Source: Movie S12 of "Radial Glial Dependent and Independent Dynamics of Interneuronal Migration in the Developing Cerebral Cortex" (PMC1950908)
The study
The authors film genetically labelled interneurons and radial glia together in slices of developing mouse cortex, to examine how interneurons move within the cerebral wall and what influence, if any, radial glia have on that movement.

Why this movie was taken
It is one of several close-up examples from the ventricular zone, where radial glial cell bodies lie. Embryonic day 16 Dlx5/6-cre-IRES-EGFP cortex was electroporated with BLBP promoter-DsRed2, cut into 200 µm coronal slices and imaged live by confocal microscopy (20× objective) within 24 hours. Green (EGFP): interneurons generated in the ganglionic eminence. Red (DsRed2): radial glia; many, but not all, are labelled. The yellow asterisk marks the interneuron to follow. Single panel; total time 4.3 h. Frame interval, scale and slice orientation are not given for this movie, and no clock is printed.

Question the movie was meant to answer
How does the marked interneuron move in relation to a radial glial cell body, and does its movement change during the recording?

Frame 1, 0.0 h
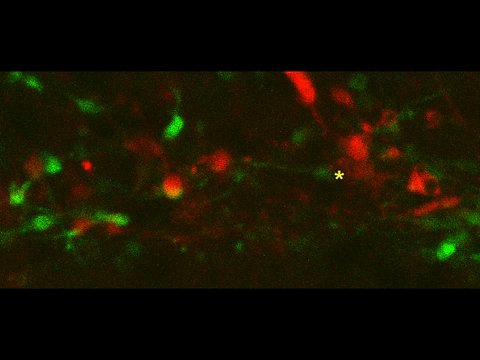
Two cell populations share the ventricular zone here. Radial glia, reported by BLBP-promoter DsRed2, keep their cell bodies in this zone; they are the cortical progenitors, and their long fibres guide newborn excitatory neurons outward. Interneurons, reported by Dlx5/6-driven EGFP, are born in the ganglionic eminence and enter the cortex from outside. From other work, such interneurons extend a leading process that samples guidance cues, then pull the nucleus and soma forward in jumps, using microtubules and actomyosin. The movie asks whether a radial glial soma merely lies in the path of such a cell or changes its course, pace or pausing.

At the start, the marked interneuron has the polarized shape of a migrating cell: a small, weakly fluorescent soma bears one long, thin process that runs away from the neighbouring cluster of glial bodies and ends near another, more distant labelled soma. That process is probably the leading one, but a single frame cannot exclude a trailing process, so direction is still open. Nor does apparent closeness prove contact, since cells may lie at different depths and some glia are unlabelled. Other interneurons point in various directions, and many sit near glial bodies, so encounters should be common.

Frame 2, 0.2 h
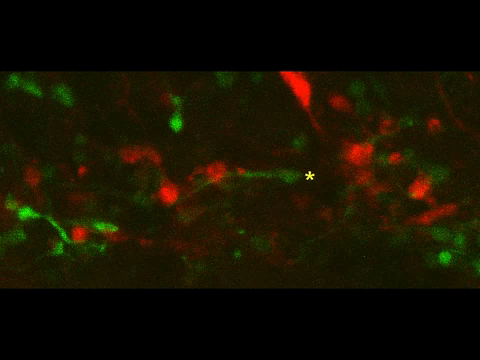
The marked interneuron is migrating toward the more distant glial soma, which settles the open question: the long process is the leading one. Its soma has advanced by somewhat more than one and a half of its own lengths along the line of that process, while the glial body ahead has barely moved along that line, so slice drift cannot explain the advance. A step this large fits soma translocation, probably with microtubules and actomyosin drawing the nucleus into the process, although two time points, whose real spacing is not printed, cannot separate a jump from steady gliding.

The leading process is now brighter and reaches the glial soma. A faint EGFP strand continues past it toward the next glial body; this may be the same process, which would mean its tip has already passed the glial cell, or it may belong to another interneuron. The marked soma still has a gap to cross, so no slowing or turning at the glial body can be judged yet.

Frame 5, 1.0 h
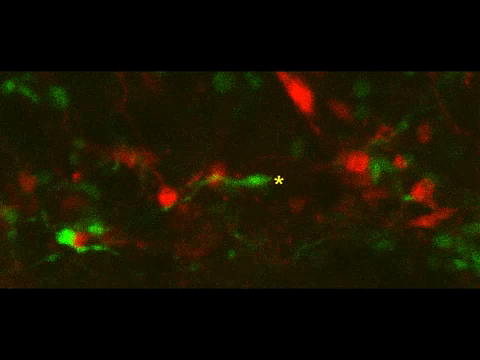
The marked interneuron keeps drawing its soma along the leading process and is now closer to the glial body ahead. The step completed by 0.7 h is at least twice the one that follows, but this is weak evidence of slowing: the 0.5 h image repeats the 0.2 h image, so the larger step may have taken longer. Jump and rest, steady gliding and early slowing near the glial cell all remain possible. The soma has become a brighter spindle, as expected of a nucleus squeezing into the process, though a shift in focal depth could also brighten it.

The process now runs across the glial soma and appears continuous with the strand reaching the next glial body. This favours a single long process, whose tip has already passed the first glial cell; overlap still does not prove contact.

A second interneuron, farther along, moved its soma up against another glial body by 0.7 h and stayed there through 1.0 h, with a process extending beyond it. That is a possible pause at a glial cell, but too brief to call one.

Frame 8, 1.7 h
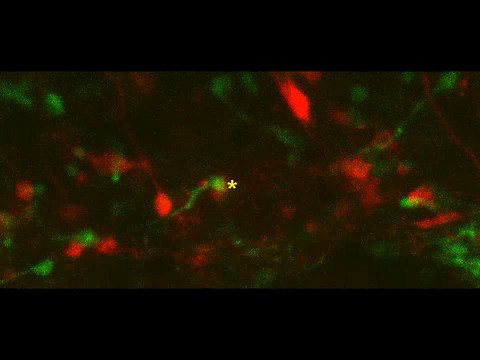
The marked interneuron makes one quick jump and then stops at the radial glial soma. By 1.2 h its soma has advanced by about one and a half of its own lengths, closing the gap, so the shorter step before 1.0 h was not the start of steady slowing. From 1.2 to 1.7 h the soma stays there, rounded instead of spindle-shaped, with its signal overlapping the glial DsRed2. The leading process meanwhile stays extended toward the next glial body and brightens, so the cell keeps its polarity while its soma rests. Glial adhesion or a physical obstacle could hold the nucleus back, but an ordinary rest would look the same: interneurons migrating in culture average about half an hour between jumps [PMC7642122]. Overlap still does not prove contact.

The second interneuron's possible pause ends: by 1.2 h a bright soma lies beyond its glial body, where its process had extended. It can no longer be identified by 1.4 h, so its later course is unknown. Another interneuron rests its soma against a different glial body from 1.2 to 1.7 h, a second example of a stop beside a labelled glial cell.

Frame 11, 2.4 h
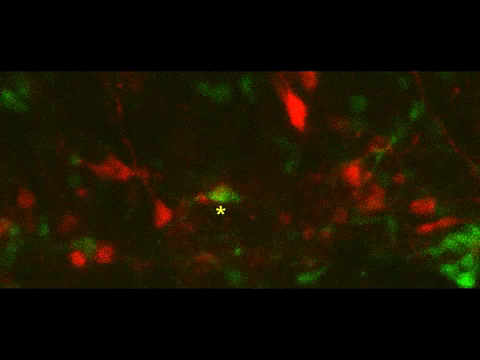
The marked interneuron stays at the glial body and dismantles its leading process, so its pause may be turning into a change of direction. At 1.9 h the process still reaches toward the next glial body; by 2.1 h its far part is much fainter, and by 2.4 h only a short, faint stub remains. The soma thickens meanwhile and still overlaps the DsRed2, and it keeps its place relative to neighbouring glia, so it has not migrated. Cytoplasm probably flows back as the process retracts, though the process could also have tilted out of focus. The stop now exceeds an hour, longer than the half hour or so typical between jumps in culture [PMC7642122], so an ordinary rest is a less likely explanation.

A short EGFP taper now points back the way the cell came. It may be a new leading process, which in other studies can form at the soma as the old one withdraws [PMC10695954], or only a trailing tail.

The interneuron that had rested against a different glial soma since 1.2 h appears on its far side by 1.9 h and then dims. There a stop of at least half an hour seems to end in passage, not reversal.

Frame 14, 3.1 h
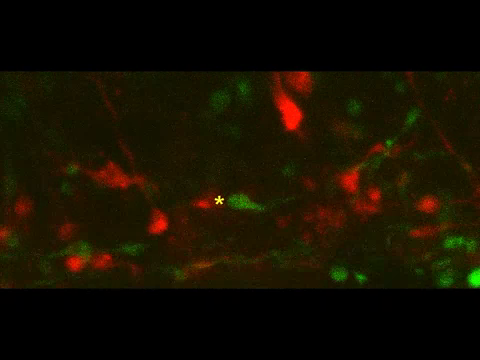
The marked interneuron reverses course: it leaves the glial soma and starts back the way it came, slowly at first. Most of its overlap with the DsRed2 body is lost by 2.6 h, and by 3.1 h its centre lies roughly one and a half soma lengths from that body, now dimmer, with only a narrow space between them. Neighbouring glia drift slightly the opposite way, so slice movement cannot explain the separation.

The soma moves first as a rounded body, barely advances by 2.9 h as a thin process becomes visible ahead of it, then by 3.1 h tapers into that longer process. The earlier short taper was therefore probably the new leading process, while the last faint trace of the old one is gone by 3.1 h. In other studies, a new process arising near the soma can take over the centrosome and the nucleus follows, giving just such a polarity reversal [PMC10695954]; that is probably the mechanism here, with actomyosin driving the nucleus.

The turn follows more than an hour at the glial body, consistent with a contact cue, but interneurons may also reverse spontaneously or in response to diffusible signals.

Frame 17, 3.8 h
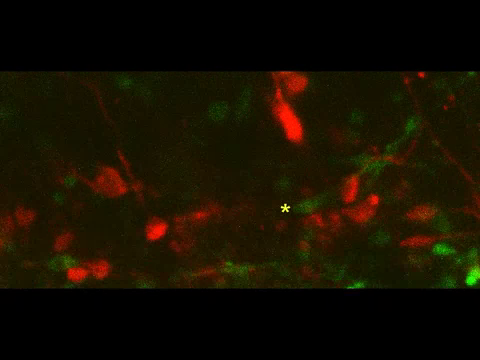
The marked interneuron keeps to its reversed course and speeds up, returning to the glial cluster beside which it began. Its soma hardly moves up to 3.3 h, staying compact and bright with a faint process ahead; it then advances by less than its own length by 3.6 h and by about two lengths more by 3.8 h. The glial body it left stays behind, now at least three interneuron lengths away, so this is true migration.

At 3.6 h a small EGFP swelling lies in the leading process just ahead of the soma, and by 3.8 h the soma has moved past that position. In other studies, the centrosome enters such a swelling before the nucleus follows [PMC7642122], probably the mechanism here.

At 3.3 h the soma is only about half its own length clear of the glial body it left, so this rest does not show that pausing is independent of glia. By 3.8 h the soma is dimmer, probably changing depth, and lies next to the cluster; whether it will stop there is unknown.

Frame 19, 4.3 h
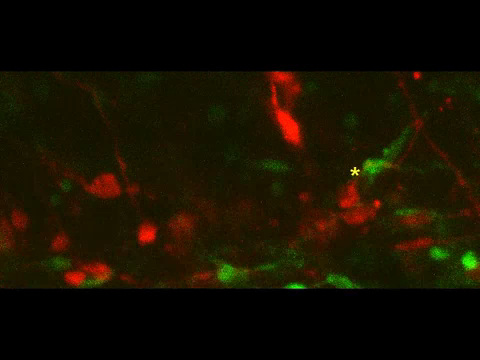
The marked interneuron apparently does not stop at the glial cluster beside which it began: it passes the nearest glial body and its path bends obliquely along a thin DsRed2 fibre leading from that body. By 4.1 h EGFP is stretched alongside the body, and by 4.3 h a bright, compact soma overlaps the fibre, roughly four of the cell's own lengths from its 3.8 h position, while the glia barely shift. This fits the nucleus being pulled into the leading process, probably by microtubules and actomyosin.

Identity is less secure here. An oblique, beaded EGFP strand has occupied this fibre since before the marked cell turned back, so it probably belongs to another interneuron. A bright bulge at its far end dims as the soma appears, so the two cells may overlap or be confused. The fainter sideways EGFP also predates the arrival, so neither strand is good evidence of a branched leading process. The marked cell may be following the glial fibre, the other interneuron, or both.

In this movie, one glial encounter precedes a long pause and a reversal, while another brings no visible stop. Glial contact may therefore influence the course, but does not by itself dictate it.

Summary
Dlx5/6-EGFP interneurons enter the cortex from the ganglionic eminence and migrate among BLBP-DsRed2 radial glia, the resident progenitors. From other work, they extend a leading process, then pull the nucleus after it using microtubules and actomyosin.

The marked interneuron began near a glial cluster (0.0 h) and moved along its leading process toward another glial soma, reaching it by 1.2 h. Its soma then rounded and stayed until about 2.4 h. The leading process, which had extended past the glial cell, faded from 2.1 h and was a short stub by 2.4 h, when a short taper pointed backward. By 2.6 h the soma was separating from the glial body, and by 3.1 h a process clearly led the way back. The soma crept until 3.3 h, then accelerated, reached its starting cluster by 3.8 h, and apparently passed the nearest glial body by 4.3 h along an oblique glial fibre. Neighbouring glia drifted only slowly, so these were real migratory movements. The 0.5 h image repeats the 0.2 h one, so the pace of the first steps is uncertain.

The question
The interneuron approaches a radial glial soma, pauses beside or over it for more than an hour, then reverses. The frames at 0.0 and 1.0 h show the approach, 1.2–2.4 h the pause, 2.1–2.4 h the loss of the old process, and 2.6–3.8 h the return. The change in movement is therefore clear.

The glial role is answered only partly. Timing and position fit a contact-dependent cue, and the pause outlasts the half hour or so typical between jumps in culture [PMC7642122]. But overlap does not prove contact, some glia are unlabelled, and spontaneous reversal or a diffusible signal remains possible. The cell also passed another glial body without visibly stopping, although its identity at 4.3 h is less secure because another interneuron's strand already lay there.

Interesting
1. The leading process apparently passes the glial soma by 1.0 h, yet the interneuron's own soma stops there. The block may act on the nucleus, not the tip. Confidence is moderate, because the strand could belong to another cell. Sparse labelling and three-dimensional imaging with a nuclear marker would test this.

2. The old process shrinks as a rear taper appears, and the new front later carries a swelling (3.6 h). This suggests a switch in polarity with centrosome repositioning, as described when new processes form near the soma [PMC10695954]. I am fairly confident of the reversal, but the centrosome is a guess. Live centrosome labelling, with and without myosin II inhibition, would test it.

3. Another interneuron rested its soma against a different glial body from 1.2 to 1.7 h, then appeared on its far side by 1.9 h. A stop beside a glial soma may thus end in passage or in reversal, so what decides the outcome is open. Confidence is moderate, since depth and identity across the crossing are uncertain. Comparing pause length and outcome across many encounters, in z-stacks with all glia labelled, would test it.

